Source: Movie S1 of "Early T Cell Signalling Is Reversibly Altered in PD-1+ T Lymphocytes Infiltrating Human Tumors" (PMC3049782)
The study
The authors isolate T lymphocytes that had infiltrated human tumours (TIL) from freshly resected lung, melanoma and kidney tumours, and test how they signal when stimulated, either straight after resection or after time in culture.

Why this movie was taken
It is an example of TIL put together with large cells isolated from the same patient's non-small cell lung carcinoma. The TIL had been kept in culture for 3 days, then loaded with the calcium dye fura-2 and added to the large cells. Top panel: brightfield, showing both cell types. Bottom panel: fura-2 calcium signal in pseudocolour; only the TIL are described as dye-loaded. Fura-2 is reported as the 350/380 nm fluorescence ratio, which rises with calcium; no colour scale is given. The methods state imaging at 37°C, one image every 5 s, with a 10x or 20x objective; whether each movie frame is one acquisition is not stated. No clock or scale bar is visible in the frames supplied. The caption does not say whether superantigen was added.

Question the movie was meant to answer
Does calcium in a TIL change when it meets a large tumour-derived cell, and if so, when and in what pattern?

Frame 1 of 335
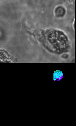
A tumour-infiltrating T cell is about to be tested against a large cell from the same patient's lung tumour, and the two have not yet met. The only dye-loaded cell is the small round TIL, which lies a short gap away from the large, granular cell. That cell is spread and drawn out into a tapering process, so it is adherent, but its shape alone cannot say whether it is a carcinoma cell or, for example, a macrophage.

In T cells generally, receptor recognition of peptide-MHC activates Lck, ZAP-70 and PLCγ1. The resulting IP3 empties ER calcium stores, and STIM1 then opens Orai1 channels in the plasma membrane. The calcium influx helps arrest the crawling cell, drives NFAT and supports killing. TIL often signal poorly, so the test is whether this one, after three days in culture, can still run this pathway on contact.

For now the TIL is rounded, with no visible leading edge or tail, so it is probably not crawling. Its fura-2 ratio is fairly uniform, apart from rim differences that may be thin-edge ratio noise. This is probably its pre-contact baseline, though without a scale I cannot call it low. The small body touching the large cell gives no fura-2 signal, so it is not evidently a loaded TIL.

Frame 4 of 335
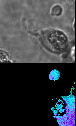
The TIL has not met the large cell and shows no calcium response. It shifts sideways by roughly a third of its diameter without closing the gap and stays round with no leading edge, so this is probably drift rather than directed crawling. Its bulk fura-2 ratio holds steady. The low-ratio patch swaps sides between frames, which supports the earlier reading of rim noise, probably from slight movement between the two excitation exposures.

The large cell is alive and remodelling: its blurred, granular process resolves into a thinner curved strand bordering a faint veil of membrane, probably through actin-driven retraction and ruffling.

The extensive fura-2-channel signal appears within one frame, as an object enters beside the large cell. It is probably a strongly fluorescent clump or cell whose stray light, perhaps with autofluorescence, lifts the large cell's granules above threshold. That is not evidence of a calcium rise in the large cell, but the TIL is no longer the only fluorescent source.

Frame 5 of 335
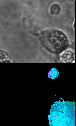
The TIL is still unengaged and shows no calcium response. It slides about a sixth of its diameter, round and without a leading edge, and slightly widens the gap to the large cell, which favours passive drift. Its bulk fura-2 ratio is steady, and the low-ratio patch lies on the side it is moving toward, as expected if it shifts between the two excitation exposures.

The entering object is now recognisable as a rounded, coarsely granular cell, somewhat larger than the TIL, lying against the large cell. It arrived too far and too fast to be crawling, so it was probably carried by fluid. The fluorescence covers far more than this newcomer, including cell-free ground, so stray light is the likely source, and its ratio shift is not evidence of calcium signalling in either cell. The newcomer may be heavily dye-loaded or dying.

The large cell's curved strand fades to a short stub with a granular veil, so ruffling fits better than the steady retraction I suggested earlier.

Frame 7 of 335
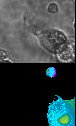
The granular newcomer, not the tracked TIL, gives the first candidate calcium response. While pressed against the large cell, it develops a raised fura-2 ratio over two successive frames, in a compact patch matching its own body. This corrects my dismissal of its fluorescence as stray light only: the surrounding haze probably still is, but the newcomer itself may be signalling. If it is a large, dye-loaded TIL, contact-triggered store release and Orai1 influx would fit; its broader, ruffled outline overlapping the large cell could be adhesion or spreading. Calcium leaking into a dying cell, or detector saturation distorting the ratio, would fit too, particularly as the haze changes little.

The tracked TIL stays round, separate and near its earlier ratio. Its low-ratio rim now trails its small drift, weakening the simple link I drew with travel direction but still suggesting an edge effect.

The large cell swells a rounded lobe at the base of its process, and the thin strand beyond sharpens again, supporting active membrane ruffling.

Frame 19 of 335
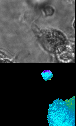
The tracked TIL shifts from a passive-looking sphere to an active, irregular cell, with no accompanying calcium rise. It first forms a small point on its underside, then a notch facing the large cell's process. This is probably actin-driven protrusion, perhaps the start of polarisation. The blurred object beside it arrives later, so did not cause the notch. The TIL drifts modestly nearer, but its bulk fura-2 ratio stays steady; the low-ratio rim keeps changing sides.

The large cell withdraws its old outer strand and raises a new thin, curved one from the process base, which now reaches almost to the TIL. Contact is possible but unresolved, so a flat ratio does not yet mean failed signalling.

The newcomer's raised patch lasts about four frames at full strength, then vanishes between two successive frames although the cell stays attached. Pumps normally need longer than a single 5 s interval to clear a large calcium rise, so an imaging cause, such as saturation in one excitation channel of this very bright cell, is probably likelier than the contact-triggered response I proposed. The patch is graded rather than flat, so a real but very brief transient is not excluded.

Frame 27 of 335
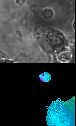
The tracked TIL returns to a smooth sphere and still shows no calcium response. Its notch and point are lost within a few frames, so the polarisation I suggested last time was not sustained and may never have begun. The TIL drifts about a fifth of its diameter toward the large cell, but a clear gap remains. Its bulk fura-2 ratio holds steady. The low-ratio patch fades, then returns opposite a slightly raised rim, as expected if the cell shifts between the two exposures.

The large cell pulls its tapering process into a broad, blunt, granular lobe, probably through actomyosin contraction and ruffling. The thin strand first appears continuous with this lobe, then ends short of it beside the TIL and curls into a loop. It could be a severed membrane tether recoiling or a ruffle edge leaving focus, but a loose fibre is possible, so it is weaker evidence of contact than I implied.

The newcomer stays attached without another raised patch, giving no support for sustained signalling.

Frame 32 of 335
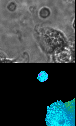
The tracked TIL still has not engaged the large cell and shows no calcium response. It stays round and slides about a quarter of its diameter alongside the large cell's process, leaving a gap. Another small round cell drifts further in broadly the same direction, so fluid movement probably carries both. That cell gives no fura-2 signal; it may be an unloaded lymphocyte or a red cell, so not every small round cell here can report calcium.

The TIL's low-ratio patch and raised rim sit on opposite sides, then swap ends two frames later while the bulk ratio holds. That strengthens the case for movement between exposures over local calcium entry.

The large cell keeps remodelling: its blunt lobe sharpens into a point, then softens into a fine loop, while a thin veil edge arcs toward the TIL, probably actin-driven ruffling. A faint strand briefly seems to rejoin the lobe to the distant loop, so the severed tether I suggested is less likely.

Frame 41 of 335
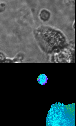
The tracked TIL begins to move independently toward the large cell, still with no calcium response. It first slides slightly away, then reverses and ends roughly a quarter of its diameter nearer, while the unlabelled small cell keeps drifting steadily the other way. That divergence weakens my explanation that shared fluid flow carries both. The TIL's outline also turns slightly oval and angular, so it may be crawling or held by a fine tether, although uneven flow or rolling remains possible. A narrow gap separates it from the large cell body. Its bulk fura-2 ratio holds steady, and the opposed low and raised rims again look like movement between exposures.

The large cell smooths its ruffled lobe into a rounded margin, while a thin, nearly straight strand running from its tip past the TIL becomes clear and persists. This is probably a retraction fibre or membrane tether under tension, which further weakens the severed-tether idea. It lies close beside the TIL, but touch is unresolved.

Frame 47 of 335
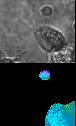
The tracked TIL makes its closest approach so far to the large cell, then moves off without a calcium response. Over the first three frames it narrows the gap until their edges almost meet, then reverses and retreats by more than half its diameter. Any touch was too brief or slight to resolve, so this is not a clear test of recognition. The TIL stays mostly rounded, without a leading edge, and reverses sharply, which weakens the crawling I suggested last time; drift, perhaps on a fine tether, fits better. Its bulk fura-2 ratio holds, while the low-ratio rim wanders and ends opposite a thin raised rim, again like motion between exposures.

The large cell loses its long straight strand, and the margin near the TIL frays into faint, fine projections. A dim strand now seems to point toward the TIL, possibly a tether, but I cannot see it join. A neighbouring adherent cell replaces its rounded lobe with thin spikes, probably actin-driven remodelling.

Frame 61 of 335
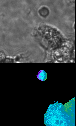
The large cell appears to reach the tracked TIL with a thin process, the clearest candidate contact so far, yet the TIL shows no calcium response. The dim strand noted earlier darkens into a short stalk that seems to join the TIL's underside, then fades over the next few frames. It is anchored on the large cell, so it is probably that cell's filopodium or retraction fibre, although overlap in depth could mimic contact.

The TIL stays round and nearly in place, which fits tethering, but it does not drift off freely once the stalk is lost. Its bulk fura-2 ratio holds while the low-ratio rim circles the cell. A narrow touch may offer too little membrane or ligand to trigger its receptors, so this is not proof of failed signalling.

The large cell's margin frays below the TIL, while the neighbouring adherent cell pulls its long spike into a knob, probably actin remodelling. The newcomer coarsens into bright, vesicle-like bodies without a new raised patch; stress is possible, though a focus shift may contribute.

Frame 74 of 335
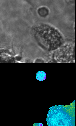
The tracked TIL is still resting: it stays within a fraction of its diameter, a clear gap from the large cell, and its bulk fura-2 ratio holds. Its underside briefly tapers toward the large cell, then rounds off, so a fine tether may be holding it, but I cannot see one. The low-ratio rim fades while the cell is steadiest and later reappears on the opposite side, again favouring motion between exposures over local calcium change.

The large cell draws in its frayed margin and becomes a smoother oval, probably through actomyosin contraction, leaving less membrane to probe the TIL. The neighbouring adherent cell extends fine, upright spikes.

A small round cell settles near the newcomer with its own fura-2 signal, so it is probably a second loaded TIL. Its ratio looks higher than the tracked cell's, but it is cut off by the field edge and close to the bright haze, so activation is uncertain. The newcomer regains a fine grain, so the coarse bodies I linked to possible stress were more likely focus or passing material.

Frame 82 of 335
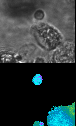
The tracked TIL settles closer to the large cell but has not responded. After hovering, it shifts about half its diameter over the last few frames toward the large cell's blunter end. Only a narrow gap remains, and a faint membrane edge on the large cell now lies just beneath it, so contact is possible but unresolved. The TIL stays round with no leading edge, so drift or tether shortening fits better than crawling. Its bulk fura-2 ratio holds, as expected if no productive receptor engagement has occurred. The low-ratio rim still wanders.

The neighbouring adherent cell loses its upright spikes and then spreads a thin, arched veil toward the large cell, probably a switch from bundled filopodial actin to a branched, sheet-like ruffle.

The second loaded TIL comes further into view, slightly angular. Its higher-ratio side stays put, unlike the tracked cell's wandering rim, which could mean raised calcium; but there is no clear rise over time, and stray light from the bright haze could bias it.

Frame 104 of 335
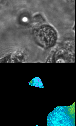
The tracked TIL has now engaged the large cell and is spreading on it, but its bulk calcium has not risen. Still round, it first closes the remaining gap. Its underside then flattens against the large cell, and it becomes angular and finally wedge-shaped, drawn out along the large cell's margin. Unlike the earlier fleeting notch, this change builds progressively, so it is probably integrin adhesion with actin-driven spreading. In T cells generally, LFA-1 binding to ICAM-1 can form such a contact before or without receptor-triggered calcium release, so the flat ratio may reflect a searching phase.

A small raised patch appears only in the last frame, at the TIL's outer tip, just as a refractile body arrives beside it. Local entry is possible, but thin-edge noise or stray light fits as well. The low-ratio rim fades once the cell is anchored, again favouring motion between exposures.

Meanwhile the large cell rounds up, probably through actomyosin contraction that began before contact.

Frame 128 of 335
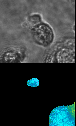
The tracked TIL fires its first clear calcium response, a whole-cell spike that follows spreading on the large cell. Its ratio stays near baseline while it holds a thin extension along the large cell's margin, begins to lift at frame 114 and is near its maximum one frame later. It stays high through about frame 121, then falls steadily and is almost back to baseline now. It spends about 10 frames above half height, roughly 50 s if each frame is one 5 s acquisition. The neighbouring haze does not rise, so this is not a field-wide shift. The rise fills the cell but is strongest at its underside and outer tip.

Receptor-triggered IP3 release, with some Orai1 entry, is the likely source, and SERCA and PMCA pumps probably clear it. T cells bound to anti-CD3 beads also gave fast-rising transient signals after stable contact but not after passing collisions [PMC2653282]. The fall suggests unsustained entry, or one spike of an oscillation. Antigen recognition is not proven.

The TIL withdraws its extension and rounds up once calcium has risen but stays attached, probably through actomyosin contraction. The tip patch at frame 104 vanished once the refractile body left, so stray light was likelier than local entry.

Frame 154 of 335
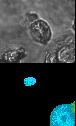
The attached TIL fires two further calcium spikes, so the first was one of an intermittent or oscillating series. Its ratio returns close to baseline by frame 132, jumps between 136 and 137, and falls back by about 144. A smaller rise then spans frames 148 to 152 and peaks at 149. It involves the whole cell and stands well above the pre-contact flicker, with no refractile body nearby. Successive onsets are about 22 and 11 frames apart, or roughly 110 and 55 s if each frame is one 5 s acquisition, and each spike is smaller than the last. In other T cells, such spikes arise as store emptying opens Orai1 and stores then refill; incomplete refilling could shrink the later ones. Repeated brief receptor engagement would also fit.

Both rises are again uneven, strongest on the side bearing a small granular bleb, which could belong to either cell. That could be local release or entry, or uneven thickness. Refractile bodies pass during the first of them, but the ratio decays over several frames after they move, so stray light is an unlikely cause.

The TIL and the large cell shift together, supporting firm attachment. The neighbouring adherent cell swells a rounded lobe, then partly draws it in, probably a bleb or ruffle.

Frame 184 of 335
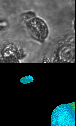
The attached TIL fires a fourth calcium rise after a longer quiet stretch, so its signalling is intermittent rather than a steady oscillation. Its ratio sinks to or slightly below the pre-contact level by frames 163 to 172, creeps up from about 173, then climbs across the whole cell from 181 to a peak at 184. That peak comes about 35 frames after the last, roughly 3 min if each frame is one 5 s acquisition. The slow ramp differs from the first two spikes, which jumped within a frame or two. It could mean weak IP3 production slowly approaching the release threshold, or intermittent receptor engagement. The haze is steady, and the rise begins before the refractile body passes at 183, so stray light is an unlikely cause.

The ratio is lower in the TIL body than toward the granular bleb during the quiet period, and that gradient persists in the new rise. The asymmetry I read as possible local release or entry may therefore be partly a standing difference in thickness or dye distribution.

The TIL stays joined to the large cell along a flat interface and flattens toward the bleb as calcium rises, probably by cytoskeletal remodelling. The neighbouring adherent cell breaks its rounded lobe into a ruffled fringe.

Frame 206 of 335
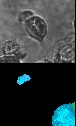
The attached TIL returns to a low calcium state, so the fourth rise was brief. Its ratio declines smoothly after the peak at 184, is mostly down by frame 188 and near baseline by about 191. It then stays at or slightly below the pre-contact level, probably because SERCA and PMCA pumps clear calcium and receptor signalling is too weak to sustain Orai1 entry.

The decline supports a real calcium signal: the ratio is still raised for several frames after the refractile body has gone, and the later passage of another such body at 190 does not lift it. The side-to-side gradient shrinks to about half as the ratio falls, so it depends partly on the calcium signal and is not only a fixed thickness or dye difference.

The TIL keeps its flat interface while the granular bleb on its side smooths into a compact lobe, so adhesion and cortical remodelling outlast the calcium signal. Another fura-2-positive round cell, probably a loaded TIL, briefly drifts past at a higher ratio, too briefly to judge signalling.

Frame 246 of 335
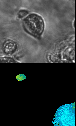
The attached TIL fires again after a long quiet stretch, now as two calcium rises in quick succession. Its ratio stays low through frame 236, about 45 frames of quiet, then climbs from 237 to a moderate peak at 240. It falls back most of the way by 244 without quite reaching baseline, and a larger rise starts at 245 and is already high at 246. The low state was therefore a pause rather than a shutdown of signalling. Renewed IP3 release followed by Orai1 entry would fit; the second rise starting before the first had cleared could mean that the first release primed the next, or that receptors were engaged again. Whether it will be sustained is not yet clear. The haze is nearly constant, so this is not a field-wide change.

The ratio is highest at the pole away from the large cell. That could reflect uneven release or clearance, but large-cell autofluorescence or uneven thickness could also skew it, so it does not locate the entry channels.

The TIL draws in its lobe and becomes compact mostly before the rise, so this calcium increase did not start that contraction. Its flat interface persists. Nearby, a granular cell loses its ruffled outline, rounds up and comes to lie apart from the darker, flat-edged body it was pressed against, probably by cortical contraction and loss of adhesion.

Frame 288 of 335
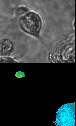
The attached TIL ends one calcium spike and fires another, so the rise at frame 246 was not the start of a sustained plateau. Its ratio peaks at 247 to 248, falls steadily to near baseline by about 258, and stays low in every frame from 260 through 285. It then lifts at 286 and 287 and jumps across the whole cell at 288. The two high points are about 41 frames apart, roughly 3.4 min if each frame is one 5 s acquisition, with no spike between them. Clearance by SERCA and PMCA, store refilling and then renewed IP3 release with Orai1 entry would fit intermittent receptor engagement.

The haze stays steady and no refractile body lies alongside, so stray light is unlikely. The pole away from the large cell again reads highest, but this still does not locate entry.

Adhesion persists while calcium is low: the pair shifts slightly together, and the TIL becomes a softer dome along its interface before the new rise. That may be slow spreading, though its blurring suggests it is also leaving focus.

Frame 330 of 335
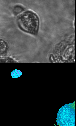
The attached TIL ends its latest calcium spike and returns to a low state, repeating its pattern of brief, intermittent signals without a plateau. Its ratio has mostly fallen by frame 295, with the pole away from the large cell clearing last, and is low in every frame from 298 to 330. SERCA and PMCA pumps probably clear the calcium, while receptor drive seems too weak to keep Orai1 entry going. The pause before frame 237 lasted longer than this one, so the silence need not be shutdown.

The TIL's above-threshold fluorescent area expands by about 40% as the ratio falls. That would fit recovery of 380 nm fluorescence as fura-2 releases calcium, though focus could contribute.

Adhesion again outlasts signalling: the pair shifts together along its flat interface. The TIL repeatedly blurs and sharpens without widening its base, so the slow spreading I suggested was probably focus. Contact has preceded every clear spike, but antigen recognition and killing remain unproven.

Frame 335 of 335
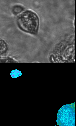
The TIL ends the movie still attached to the large cell and in a low calcium state. Its ratio stays low in every frame from 330 to 335, so no spike was missed here. The scattered lower-ratio spots reshuffle between frames, as noise would, and the flat interface is intact. Adhesion, probably integrin-based, therefore persists without raised calcium.

Across the movie, the TIL showed no clear response while separate. It spread on the large cell from about frame 97, about 18 frames before its first spike at 115 to 121. It then fired again near 137, 149, 184, 240, 247 and 288: seven rises in all, at unequal intervals and of unequal size. This irregular pattern fits intermittent receptor signalling, with store release and brief Orai1 entry, but not sustained influx. Weak antigen recognition, superantigen or a TIL signalling defect could each explain it. One pair cannot separate these, and the large cell, intact and tapered at the end, shows no sign of being killed.

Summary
A T cell that recognises a target normally adheres, then its receptor drives IP3 release of stored calcium and Orai1 influx, while SERCA and PMCA pumps restore baseline. Here the dye-loaded TIL stays round and separate until about frame 82, probably drifting or tethered. Its bulk fura-2 ratio stays steady despite a near touch at frame 44 and an apparent thin stalk from the large cell at frames 47 to 54. It then meets the large cell and from about frame 97 flattens and spreads along its margin, probably through integrins and actin, still without a bulk rise. Its first whole-cell spike starts at 114 to 115, stays high to about 121 and is nearly over by 128. Smaller rises follow at 137, 149 and 184, then a close pair at 240 and 247, and a last spike at 288. Each falls back, and the ratio is low in every frame from 298 to 335. Adhesion outlasts every spike. The large cell meanwhile loses its process, becomes compact, draws out a tapered end away from the TIL and shifts with the TIL attached, but remains intact.

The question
Largely answered for this one pair. Calcium in this TIL does change after it meets the large cell: the ratio is flat before contact (frames 1–82) and during early spreading, then rises seven times, near 115–121, 137, 149, 184, 240, 247 and 288. The pattern is delayed, brief and irregular, with no sustained plateau; each rise spends about 4 to 10 frames above half height, roughly 20 to 50 s if each frame is one 5 s acquisition. The first spike starts about 18 frames after visible flattening, about 90 s on the same assumption. The movie does not show why: there is no antigen-free control, superantigen use is unstated, the large cell's identity is unproven, and the ratio scale is uncalibrated. Timing alone does not prove that contact caused the spikes: in another T cell line, calcium oscillations were seen in 13 of 17 cells in synapses but also in 6 of 20 lone cells [PMC7084896].

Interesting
1. Spreading precedes the first spike, and attachment survives the quiet periods. Adhesion may therefore need little calcium, with receptor triggering coming later. The earlier fleeting touches gave no response, as with T cells meeting anti-CD3 beads, where stable contact but not passing collision raised calcium [PMC2653282]. I am confident of the order, not the cause. Blocking LFA-1, MHC or Src-family kinases separately, with calcium imaging, would test it.

2. The rises are unequal in size and spacing. After the first spike, three progressively later rises come without regaining its height; then, after about 45 quiet frames, a pair only 7 frames apart nearly matches it in its second member. Recovery after the long pause could mean store refilling or fresh receptor engagement; weak, intermittent receptor signalling or limited Orai1 entry could explain the lack of a plateau. I am confident of the irregularity, not the cause. Thapsigargin with calcium re-addition would test entry capacity; graded antigen would test receptor drive. In mouse tumours, TIL with a block at Lck regained receptor signalling within hours of isolation [PMC3342238], so comparing fresh with cultured TIL would be informative.

3. The large cell withdraws its process before contact, separates from the granular newcomer and then travels nearly two TIL diameters with the TIL attached, while the newcomer barely moves, so drift of the whole field is not the reason. The tapered end lies opposite its direction of travel, which suggests its own migration with a trailing rear, though loosened adhesion with flow remains possible. My confidence in the cause is low to moderate. Myosin inhibition, labelled focal adhesions and TIL-free controls would separate these; a death dye would test for late killing.

